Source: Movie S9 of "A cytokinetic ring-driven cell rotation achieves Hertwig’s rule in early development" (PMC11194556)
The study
The authors image early C. elegans embryos, which divide inside a stiff eggshell, and alter cortical pulling on microtubules or myosin activity to ask what sets the spindle's orientation relative to the cell's long and short axes.

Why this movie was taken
It compares a combined perturbation with each single one in the AB (anterior) cell of compressed two-cell embryos at 25 °C. Left: opto-lin-5, in which blue light recruits LIN-5/NuMA to the cortex to raise pulling on astral microtubules. Middle: nmy-2(ts), a temperature-sensitive non-muscle myosin II mutant, largely inactive at 25 °C. Right: both together. Spinning-disc GFP signal, projected onto the dorsoventral/left-right plane, is shown inverted (dark = signal). It reports GFP::tubulin (spindle); opto-lin-5 embryos also carry membrane-localized PH::GFP::LOV2, which outlines the cell. Contrast was adjusted separately per panel, so brightness cannot be compared. Printed clock 00:00 to 02:30 (mm:ss); scale bar 10 µm.

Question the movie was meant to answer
How do spindle orientation and length change over time in each of the three conditions?

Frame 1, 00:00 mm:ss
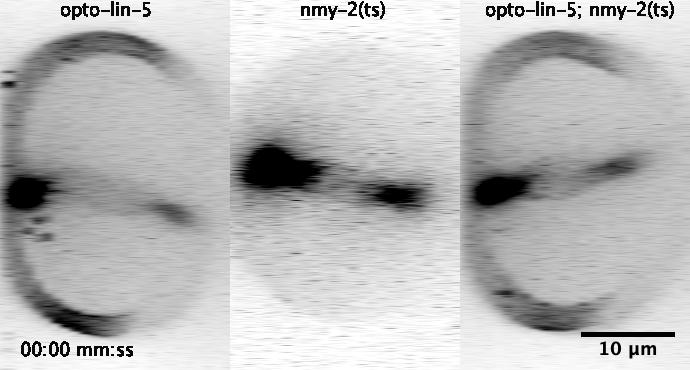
The AB cell is dividing inside a rigid eggshell, seen here end-on, and compression has given it a long and a short axis. Its mitotic spindle has a centrosome at each pole, and each sends astral microtubules toward the cortex. There LIN-5/NuMA, working with dynein, pulls on them, which can turn, shift or stretch the spindle. NMY-2 powers cortical contraction, cortical flow and the cytokinetic ring, so it could reorient the spindle by moving the cortex or the whole cell. Recruiting LIN-5 with light and disabling NMY-2, alone and together, tests whether raised pulling can set orientation and length without myosin contractility.

In all three cells the spindle now lies nearly along the short axis, tilted by about 10°. GFP::tubulin marks two separated poles roughly 12–15 µm apart, longest in opto-lin-5, with faint microtubule signal between them, and no furrow indents the cells. In the study's 25 °C control the poles are only about 7.5 µm apart before elongation, so these spindles are probably already in anaphase, although the chromosomes are unlabelled and strong pulling could itself stretch the opto-lin-5 spindles. In opto-lin-5 one pole already sits against the cortex, perhaps from strong pulling, though a single frame cannot show that. The fainter far pole and far membrane in the opto-lin-5 cells probably reflect signal loss with imaging depth, so the difference between poles should not be read as asymmetric microtubule nucleation.

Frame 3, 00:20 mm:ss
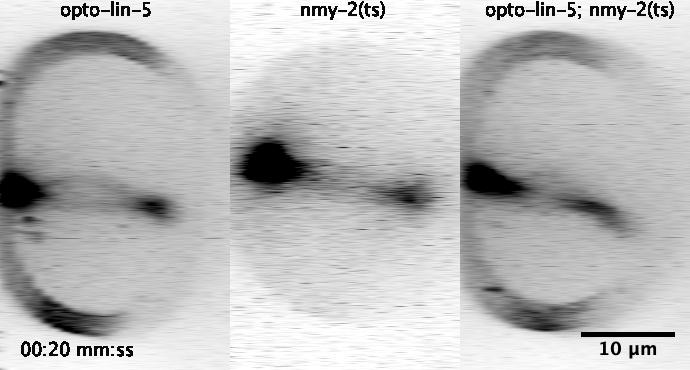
In the opto-lin-5; nmy-2(ts) cell, the spindle rocks hard: it swings through the short axis, so its tilt reverses from roughly 10° on one side to about 15° on the other. The deeper pole travels some 6 µm within the first 10 s. The nearer pole moves slightly the opposite way overall, and pole separation falls by only about 1 µm, so the spindle is turning more than changing length. That speed fits dynein-driven pulling on astral microtubules through light-recruited LIN-5, and it does not appear to need much myosin activity. One swing may be an oscillation instead of lasting reorientation. The curved deeper end could be bending under load, or blur from movement during the z-scan.

In opto-lin-5 alone, the spindle keeps its tilt and shortens by about 1 µm. The nearer pole shifts about 0.9 µm with the membrane outline, so that shift belongs to the whole cell or the focus, but the deeper pole moves about twice as far, drawing in toward its partner. In nmy-2(ts), the poles instead separate by about 1–2 µm with little rotation, probably anaphase elongation. No furrow is visible.

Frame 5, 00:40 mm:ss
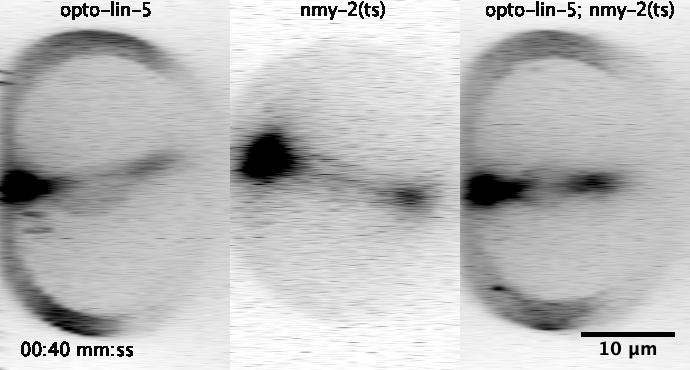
Raised cortical pulling now swings the spindle in both opto-lin-5 cells, without yet settling it in a new orientation. In opto-lin-5 alone, the deeper pole moves steadily about 4 µm across the cell in 20 s, while the nearer pole stays at the cortex. The membrane outline and its uneven labelling barely move, so the spindle pivots through the short axis within the cell, reversing its tilt. Its projected length also falls, by about 1.5 µm, either because outward pull along the short axis weakens or because the spindle tips out of the imaged plane; in one-cell embryos, recruited LIN-5 drives excessive spindle movement in all three dimensions (PMC6214656).

In opto-lin-5; nmy-2(ts), the tilt of about 15° unwinds to nearly flat. The deeper pole swings back first, then the nearer pole reverses, which supports an oscillation over a lasting turn. In one-cell embryos, similar rocking arises when opposing dynein–LIN-5 pullers alternately win and let go; that probably applies here, and it evidently persists with little myosin activity.

The nmy-2(ts) spindle tilts only a few degrees more and lengthens by no more than 1 µm, so without added LIN-5 it stays comparatively steady. No furrow is visible.

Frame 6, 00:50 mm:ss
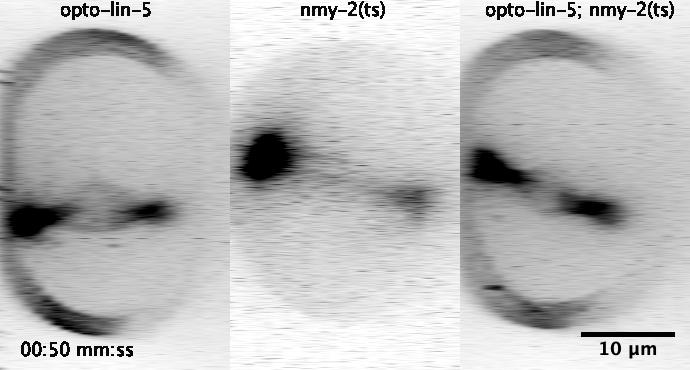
Excess pulling now moves the two opto-lin-5 spindles in different ways. In opto-lin-5 alone, both poles travel toward the same end of the cell's long axis, the nearer by about 4 µm and the deeper by about 5 µm, while the membrane outline holds still. The spindle slides off-centre with little rotation, as if LIN-5–dynein pullers on that side briefly win at both asters. Its nearer pole slides along the cortex, so contact there is not a fixed anchor.

In opto-lin-5; nmy-2(ts), the poles move about 2.5 µm in opposite directions. The spindle turns some 25° about its centre, reaching roughly 23°, its largest tilt yet. That is torque on the spindle inside a stationary cell, so strong turning needs little myosin activity. Given the earlier rocking, it may still reverse.

The nmy-2(ts) spindle barely changes in tilt or length, which supports added LIN-5 as the source of movement.

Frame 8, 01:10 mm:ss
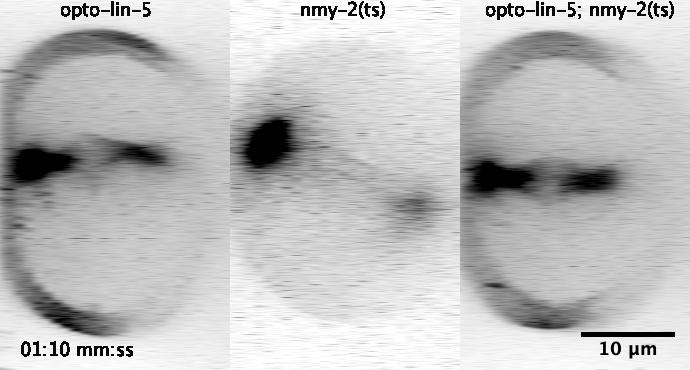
Excess pulling keeps throwing the opto-lin-5 spindles back and forth instead of holding them in a new orientation. In opto-lin-5 alone, both poles reverse and travel about 6 µm along the cell's long axis, past the cell's middle, while the membrane outline stays put. The nearer pole leads, then the deeper pole catches up, so the tilt flips by only several degrees and flips back. This fits opposing LIN-5–dynein pullers taking turns at winning, with the two asters slightly out of step.

In opto-lin-5; nmy-2(ts), the 23° tilt unwinds to almost flat, again led by the deeper pole. This second return makes oscillation the better reading and shows that it needs little myosin activity.

The nmy-2(ts) spindle turns slowly in one direction, from about 16° to 24°, and lengthens by up to 1 µm. Added LIN-5 therefore explains the fast reversals but not all rotation; native pulling probably drives this slower turn.

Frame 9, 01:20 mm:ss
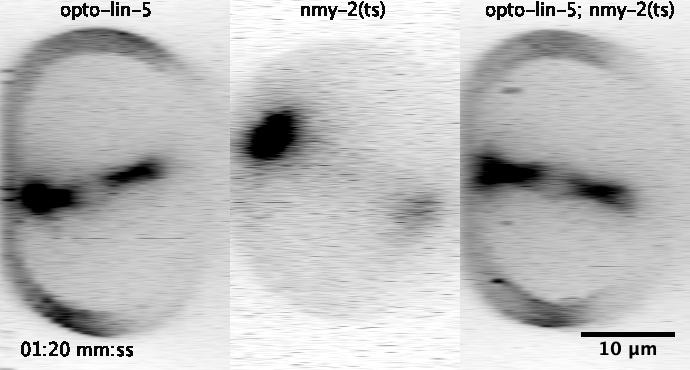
Opposing pullers seem to have switched dominance again in opto-lin-5. Both poles reverse and head back along the cell's long axis, the nearer by about 3.5 µm and the deeper by about 2 µm, while the membrane outline holds still. This third leg returns the spindle to about mid-cell, as expected of a back-and-forth oscillation. The nearer pole leads once more, so the tilt widens from about 6° to 15°, probably because its aster, close to the cortex, feels the switch first.

In opto-lin-5; nmy-2(ts), the spindle leaves its nearly flat position and tilts to about 10°, mostly through the deeper pole, which also moves outward by 1–2 µm. Pulling at that pole could be stretching the spindle slightly, but its blurred end makes the length uncertain.

The nmy-2(ts) spindle keeps turning the same way, by some 4° to about 28°, at constant length. Its slow, one-way rotation contrasts with the reversals under added LIN-5. No furrow is visible.

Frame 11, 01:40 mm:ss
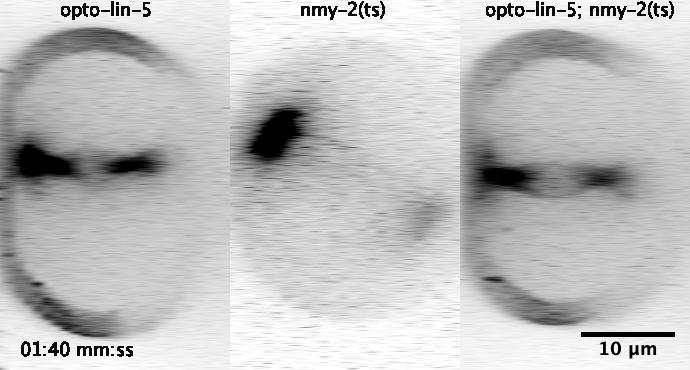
The two asters in opto-lin-5 are responding out of step to pulling that alternates between sides. The nearer pole reverses first and travels steadily by nearly 4 µm along the cortex. The deeper pole keeps going the old way for about 10 s, then turns and follows by about 2.5 µm. The 15° tilt therefore passes through zero to a slight opposite tilt and ends nearly flat, about 2 µm off-centre in a stationary cell, as expected if each aster has its own set of opposing LIN-5–dynein pullers.

In opto-lin-5; nmy-2(ts), the 10° tilt unwinds to flat within 10 s and stays there. That swing was smaller than the earlier 23° one, so rocking may be weakening. The gap between the half-spindles widens without clear outward pole movement, perhaps as an anaphase midzone opens.

The nmy-2(ts) spindle creeps on to about 31° at nearly constant length. Its poles look stretched across the spindle axis, probably centrosomes flattening in late anaphase under native pulling.

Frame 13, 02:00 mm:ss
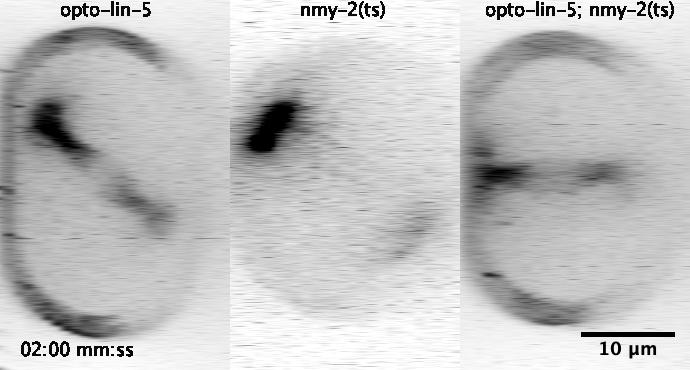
The opto-lin-5 spindle now makes its largest turn, from nearly flat to about 40° in 20 s. The deeper pole moves first, by about 4–5 µm in 10 s; the nearer pole then moves 3–4 µm the opposite way and leaves the cortex. Opposite pole movements inside a steady outline could mean torque on the spindle, if LIN-5–dynein pullers win on opposite sides at the two asters. A smooth outline would also hide a cell that turns as a whole within its shell, so myosin-driven cortical rotation could contribute; in compressed one-cell embryos the cortex rotates during cytokinesis (PMC6803361). The spindle also lengthens by roughly 3 µm as its central microtubule signal thins, as expected of anaphase elongation helped by outward pulling. This may be lasting reorientation toward the long axis, but earlier swings reversed.

In opto-lin-5; nmy-2(ts), the spindle stays flat, supporting the earlier hint that rocking is weakening. Its nearer aster spreads along the cortex. Whether reduced myosin, balanced pulling or later mitotic stage prevents a similar turn remains unclear.

The nmy-2(ts) spindle continues slowly to about 35–38°, so gradual reorientation proceeds with little myosin activity. No furrow is visible.

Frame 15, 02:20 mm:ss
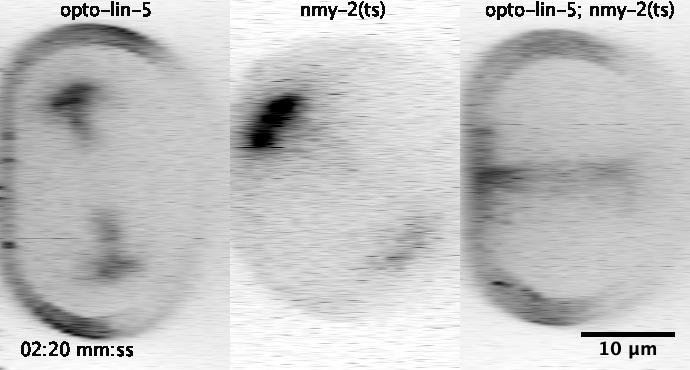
The opto-lin-5 spindle finishes its turn and holds it, so the swing now looks like lasting reorientation toward the cell's long axis. In the first 10 s the deeper pole travels about 7 µm and the nearer pole 2–3 µm, taking the tilt from about 43° to 75°. Over the next 10 s it barely changes. The outline does not indent, and the cell lengthens by about 0.7 µm along the same axis, so spindle and cell are now extending together. Without traceable marks on the cortex, the frames cannot tell a spindle turning inside the cell from spindle and cortex turning together. The spindle also lengthens by about 2–3 µm, its centre clears of microtubule signal, and both poles spread across its axis, consistent with late anaphase centrosomes being flattened by outward pulling. A longer spindle probably fits, and balances its pulling forces, best along the long axis; myosin-driven cortical movement could have helped it get there.

In opto-lin-5; nmy-2(ts), the spindle remains flat on the short axis as its microtubule signal grows diffuse, probably as it disassembles, and this cell does not lengthen. The nmy-2(ts) spindle creeps to about 45°, so myosin loss alone does not block turning. Combined with added pulling, it might, but this is one embryo per condition.

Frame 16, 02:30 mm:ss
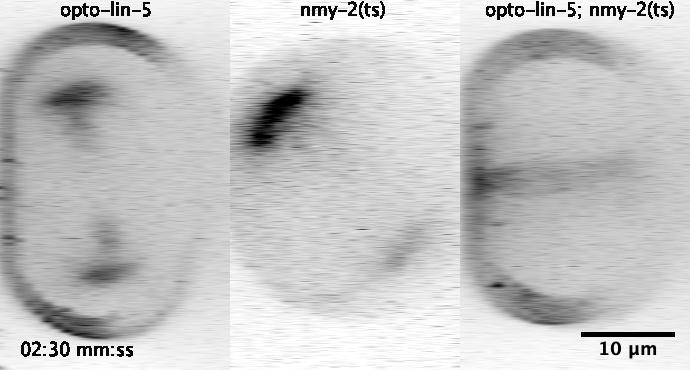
The opto-lin-5 spindle has settled near the cell's long axis despite the added pulling that earlier made it rock: over these 10 s its tilt changes by only 2–4°, to just under 80°, inside a still membrane outline. Its poles separate by roughly 0.5–1 µm, reaching about 19 µm, and have become bars lying across the spindle axis. Outward pulling is probably still spreading the late-anaphase centrosomes.

In opto-lin-5; nmy-2(ts), the axis of the remaining microtubule signal tilts by only about 3°, to roughly 5°, and the diffuse deeper end makes even that uncertain. The spindle still lies near the short axis, its nearer aster against the cortex. One guess is that strong pulling at both nearby surfaces holds it there; another is that myosin is needed to turn it.

The nmy-2(ts) spindle ends about halfway to the long axis, near 45°, with little change in length. Slow turning thus survives myosin loss, whereas this combined-perturbation embryo rocks without lasting reorientation. No furrow is visible.

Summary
The AB cell's spindle is moved through its asters: LIN-5–dynein at the cortex pulls astral microtubules, and unequal pulls shift or rotate it inside the shell-confined cell. All three spindles began near the short axis, probably already in anaphase. With LIN-5 recruited, the spindle pivoted, slid and reversed (00:20–01:40), as expected if opposing pullers alternate in dominance. It then turned from nearly flat to about 75° between 01:40 and 02:20, ending just under 80°, while the cell lengthened slightly along the same axis. Whether the spindle turned alone or with its cortex is not resolved.

With myosin largely inactive alone, the spindle turned slowly and mainly one way, from about 12° to 45°. Combining both gave fast rocking, up to about 23° near 00:50, which died down after 01:30. That spindle stayed within several degrees of the short axis while its microtubule signal became diffuse. Lasting turns accompanied elongation and broadening of the poles, probably late-anaphase centrosome flattening. No furrow was visible.

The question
The movie answers this clearly for orientation in these three embryos, but only partly for length. Opto-lin-5 oscillates (00:40, 01:20), then reorients (02:00, 02:30); nmy-2(ts) reaches about halfway; the combination stays near the short axis after its rocking ends.

Opto-lin-5 length first falls and then rises: the separation of its brightest pole regions drops from about 15 to 9 µm by 01:40, with its outer extent shrinking from 20 to 15 µm, and then reaches about 19 µm during the turn. The early fall may be real shortening or tipping out of the imaged plane. Nmy-2(ts) lengthens gradually, from about 13 to 19 µm. The combined spindle shortens from about 12 to 9–10 µm by 01:10 and does not clearly elongate afterwards, although its deeper pole is too diffuse to measure after 02:00. Axial blur weakens short-axis lengths, and there is one embryo per condition.

The study's companion recordings help. A 25 °C control turned from about 30° to nearly 90° in roughly a minute as it elongated, so a lasting turn needs no added LIN-5. Another nmy-2(ts) embryo, followed for 6.5 min, turned slowly to about 70°, so halfway is not necessarily the end point.

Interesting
1. The combined spindle neither elongates clearly nor reorients. Length may help a spindle sense cell shape, or strong pulling at both nearby surfaces may trap it. The association is clear here, the cause uncertain. Severing the midzone by laser, or blocking elongation in nmy-2(ts) alone, would test whether length drives turning; switching the light off mid-anaphase would test trapping.

2. Rocking survives myosin loss, but the fast final turn does not occur in the double. Myosin may make that turn by rotating the cortex or the whole cell. In another opto-lin-5 embryo of the study, an indentation that formed at one end of the long axis, at the equator of the short-axis spindle, moved round with the turning spindle, so cortex and spindle can turn together. In compressed one-cell embryos, rotational cortical flow depends on astral microtubule signals (PMC6803361). Confidence is moderate for myosin's involvement, low that this embryo used the same mechanism, because it shows no indentation. Marks on the cortex, more embryos and rapid temperature shifts would test it.

3. Poles become bars across the spindle axis in opto-lin-5 and nmy-2(ts), but the double's deeper pole does not visibly do so. In the study's lin-5(RNAi) embryo the poles stay compact, and in one-cell embryos losing GPR-1/2, LIN-5's cortical partner, prevents the usual expansion of disassembling centrosomes (PMC5829501). Bar formation therefore probably reports outward pulling, though axial blur may hide it in the double. Confidence is moderate. A centrosome marker and imaging along another axis would test it.

